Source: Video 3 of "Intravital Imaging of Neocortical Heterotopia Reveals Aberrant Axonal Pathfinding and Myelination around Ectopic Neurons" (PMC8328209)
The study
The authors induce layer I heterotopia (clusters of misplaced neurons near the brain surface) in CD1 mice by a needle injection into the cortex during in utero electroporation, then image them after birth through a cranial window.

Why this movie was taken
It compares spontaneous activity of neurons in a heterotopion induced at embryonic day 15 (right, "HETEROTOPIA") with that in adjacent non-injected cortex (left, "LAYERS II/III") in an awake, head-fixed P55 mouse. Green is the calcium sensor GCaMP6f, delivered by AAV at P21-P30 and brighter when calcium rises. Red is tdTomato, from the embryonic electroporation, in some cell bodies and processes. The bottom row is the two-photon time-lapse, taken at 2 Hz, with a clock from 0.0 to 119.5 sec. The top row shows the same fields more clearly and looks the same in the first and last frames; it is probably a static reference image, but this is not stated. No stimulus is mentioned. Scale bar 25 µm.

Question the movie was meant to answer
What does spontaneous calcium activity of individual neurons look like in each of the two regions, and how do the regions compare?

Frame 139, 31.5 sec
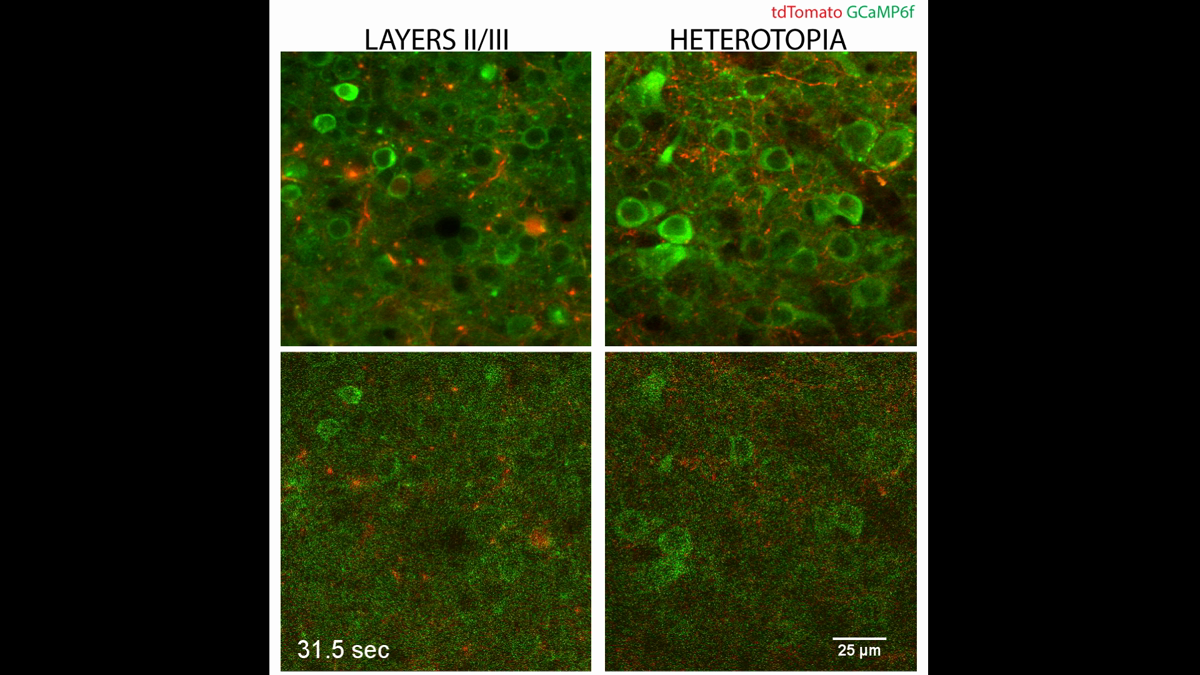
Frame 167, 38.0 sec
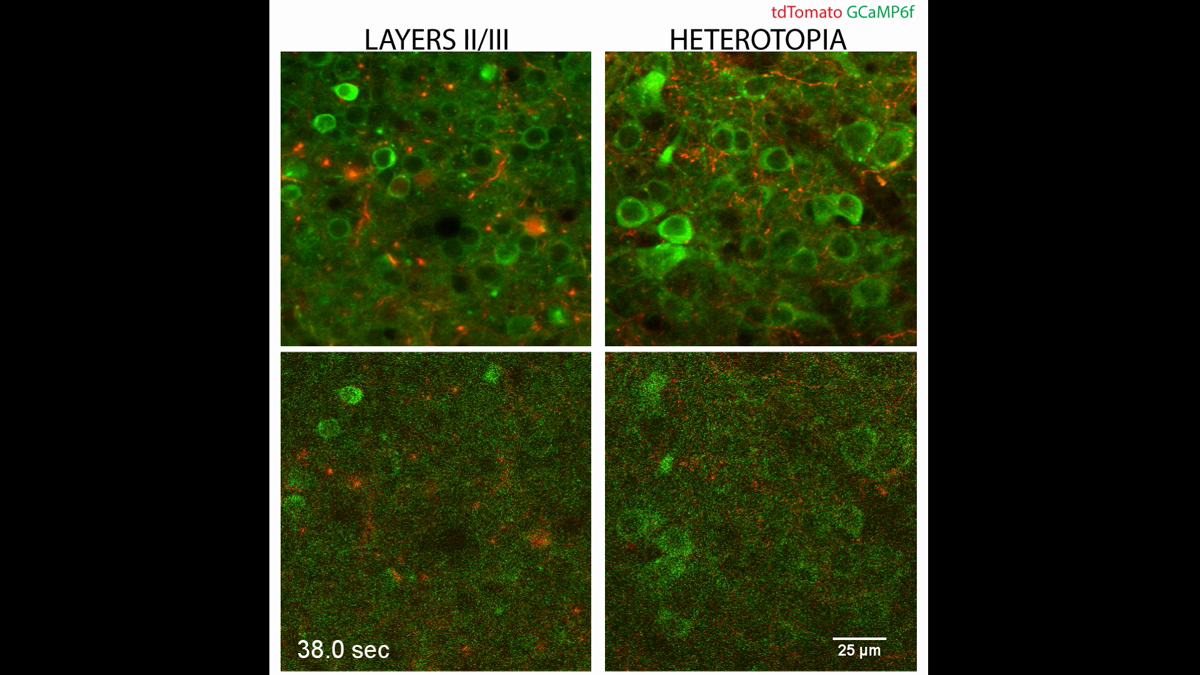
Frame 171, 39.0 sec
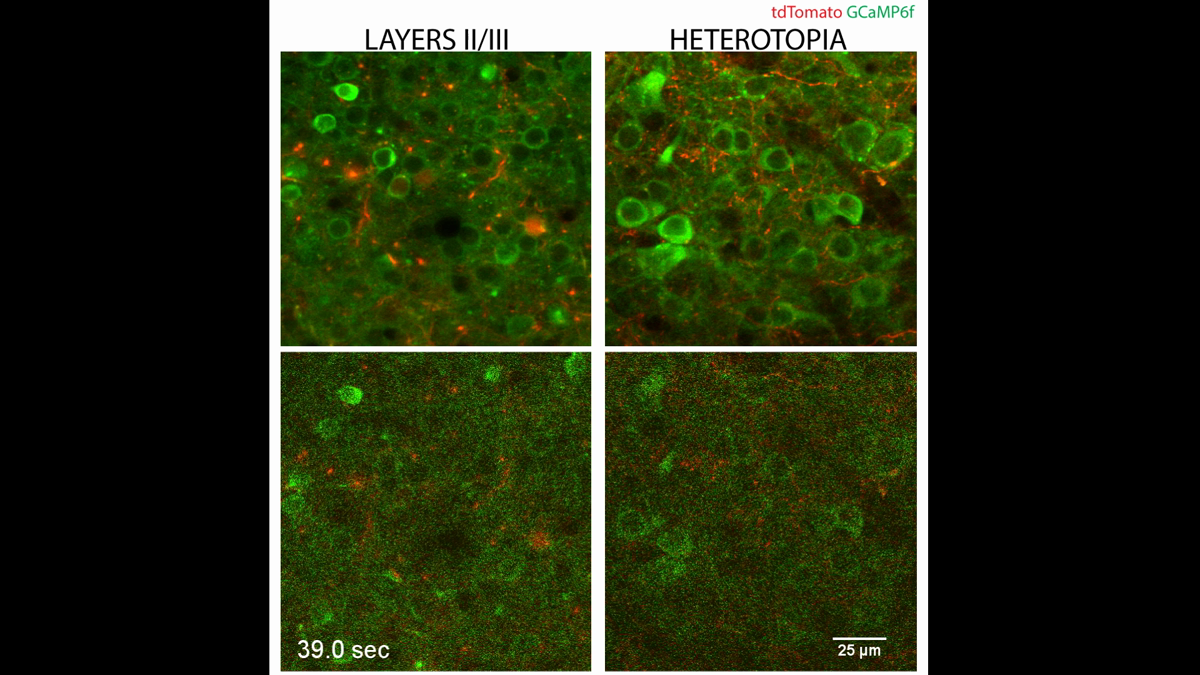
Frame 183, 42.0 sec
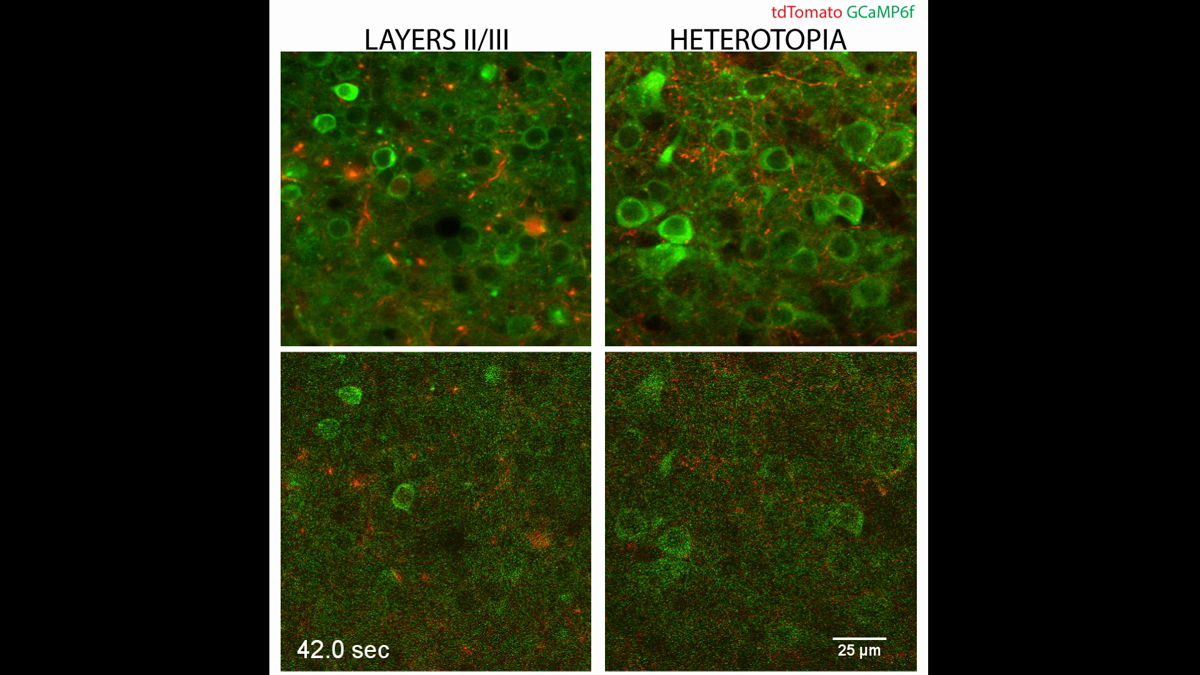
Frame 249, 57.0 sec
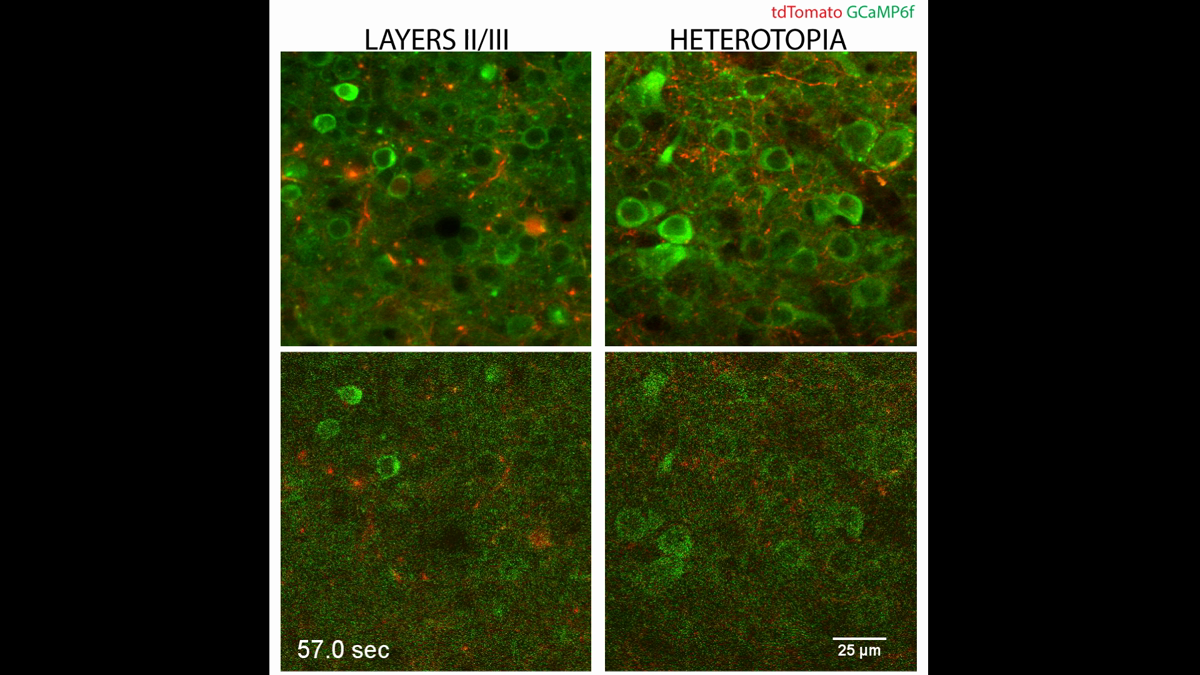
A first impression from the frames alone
One beaded fibre group spanning the heterotopion switches on repeatedly as a unit, mostly without the somata it borders. Seen: beads and strands at the same separated sites brighten together at 27.0, 44.0, 85.0, 87.5, 95.5, 99.0, 109.0 and 119.5 sec, while most bordered cell bodies stay level and tdTomato stays sharp. At 109.0 sec a curved strand also follows the edge of the corner neuron. Established: boutons of one axon load calcium together when it spikes. Inference: the unit may be one axon arbor, or a few co-driven ones, firing in bursts through the misplaced cluster. It could be a local interneuron or an ingrowing long-range or modulatory axon. A tdTomato-poor shared input that contacts somata would be a specific circuit feature of the heterotopion. Thin dendrites are not excluded.

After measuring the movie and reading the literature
Beaded fibres light up together among misplaced neurons
In one clump of misplaced neurons near the surface of an awake mouse's brain, thin beaded fibres at 62 measured spots brightened and dimmed together, mostly independently of the cell bodies around them, and a similar fibre group in a second recording of the same clump also switched on at a single whisker stimulus.

What cannot be tested comes first: whether the fibres are one axon or several, where they come from, whether they contact the cells, and whether normal layer I has the same. None of these data exist here. All positive evidence comes from one heterotopion in one mouse.

Within that limit, the first reader's observation holds. Tiny beads and short strands, scattered among misplaced neurons, brighten as one. A correlation map seeded on one bead draws a network across the field, including a beaded outline around the large edge pair. Sixty-two sites picked on half the frames covary on the other half, with one dominant component. Seven of the eight listed times are events; 119.5 s is weak, and 59.5 s, the second-highest frame, was missed.

Focus or gain is unlikely: tdTomato structure holds steady while bead green rises 1.6-fold. Against that, mean red (r 0.81) and red sharpness (r 0.51) follow the group, and background rises even in dark vessel. Bleed-through and out-of-focus fluorescence would explain these, but neither is proven. Sixteen of twenty cell bodies do not follow the group once their surround is subtracted; four do, weakly or moderately.

Ten strands correlate at about 1.0 after noise correction, without lag. One axon predicts this, but so do several axons with a slow shared drive. In identified cholinergic and noradrenergic axons, different axons can correlate above 0.8, and imaging could not follow activity above about 1 Hz.

Video 4 example 1 shows the same heterotopion at a nearby depth. Before the stimulus, a group spanning about 290 µm, including a lobe across a vessel, rises together. At the stimulus it jumps before image shift begins and stays higher than in any comparable earlier window, in one of one trial. Contrary points: some cell bodies join, one of seven arbitrary control sites correlated at 0.68, and identity with the Video 3 fibres is only suggested. Example 2 shows co-active cell bodies, not fibres.

Layer II/III shows no such network, but half-strength added signal was missed. Syn-AAV was applied topically, so local neurons are the easiest source; long-range axons are not excluded.

The paper measures calcium in cell bodies only and leaves the axons' source to future work. Movement-linked axon groups are known in normal cortex. This is a real, unreported signal and, if the fibres are axons, a new case of a known kind. Raw data with face video, tracing and staining would decide.

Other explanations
1. One axon or one local interneuron arbor (about 25%). For: strand correlations at ceiling, second eigenvalue at noise level. Against: slow bursts (autocorrelation 0.81 at 0.5 s) at 2 Hz make co-driven axons look identical; the Video 4 group spans about 290 µm and includes somata. Topical Syn-AAV makes local cells the easiest labelled source.
2. Thin dendrites (about 12%). For: smooth strands near the brightest neuron; branched processes around a cell in Video 4; one visible dendrite (pyramidal cell) brightens with the group near 27 s. Against: that cell is strongly active mainly near 27 s, while the group has about 13 peaks.
3. Axial motion, gain change or registration (about 5%). Against: red template gain 0.984; Video 4 static structures 0.987, quiet-frame control 1.002. For: red frame mean r 0.81 and sharpness r 0.51; background also rises in dark vessel (Video 3: 43.7 to 50.3; Video 4: x1.41 in vessel, surround and tissue alike). Scattered out-of-focus light is the likelier cause, not proven.
4. General neuropil activity, seen where bright fibres are in focus (overlaps the best explanation). For: frame mean r 0.88.

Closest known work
Nearest, opened by passages: PMC10238096. Cholinergic and noradrenergic axons in mouse dorsal cortex share a movement/arousal signal up to 4 mm apart; different axons correlate from about 0 to above 0.8; measurement follows activity only below about 1 Hz. Same: axon segments at many sites rising together in awake mice. Differs: identified axons, normal cortex, behaviour tracked. Left as new: such co-activity of beaded fibres inside one layer I heterotopion, with the fibre type unknown.
Abstract only: PMC5105162 (noradrenergic and cholinergic axons follow pupil); PMC12121936 (grouping subcellular ROIs of one neuron); PMC6226614 (layer 1 NDNF interneurons imaged in vivo).
Source paper PMC8328209 (opened): structural axons and somatic calcium only. Three heterotopia or malformation searches, limited to titles and abstracts of open papers, found no functional imaging of axons in a heterotopion.

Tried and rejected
Motion or gain as the cause: disfavoured, with the contrary red and background measures listed above. Sub-groups of strands: no within-strand excess or lag, but 2 Hz cannot prove one axon. Group trace in the layer II/III panel: max r 0.28, not above shifted nulls of 0.29-0.36. Layer II/III network search: at most 16 partners beyond 25 px against 50 in the heterotopion. Adding the group's signal to that panel was detected at full strength (36) but not at half or quarter, so a weaker network is not excluded. Same individual fibres in Video 4: field match r 0.33, fibre-map overlap 0.08 at the registered position and 0.12 at best (grid SD 0.03), suggestive only. Fig 8c cell 5 trace: not reproduced. The first Video 4 analyses mixed stimulus motion with signal and were replaced by pre-stimulus frames. Not run: contact with somata, tracing, behaviour, staining, and a normal layer I control (no data).

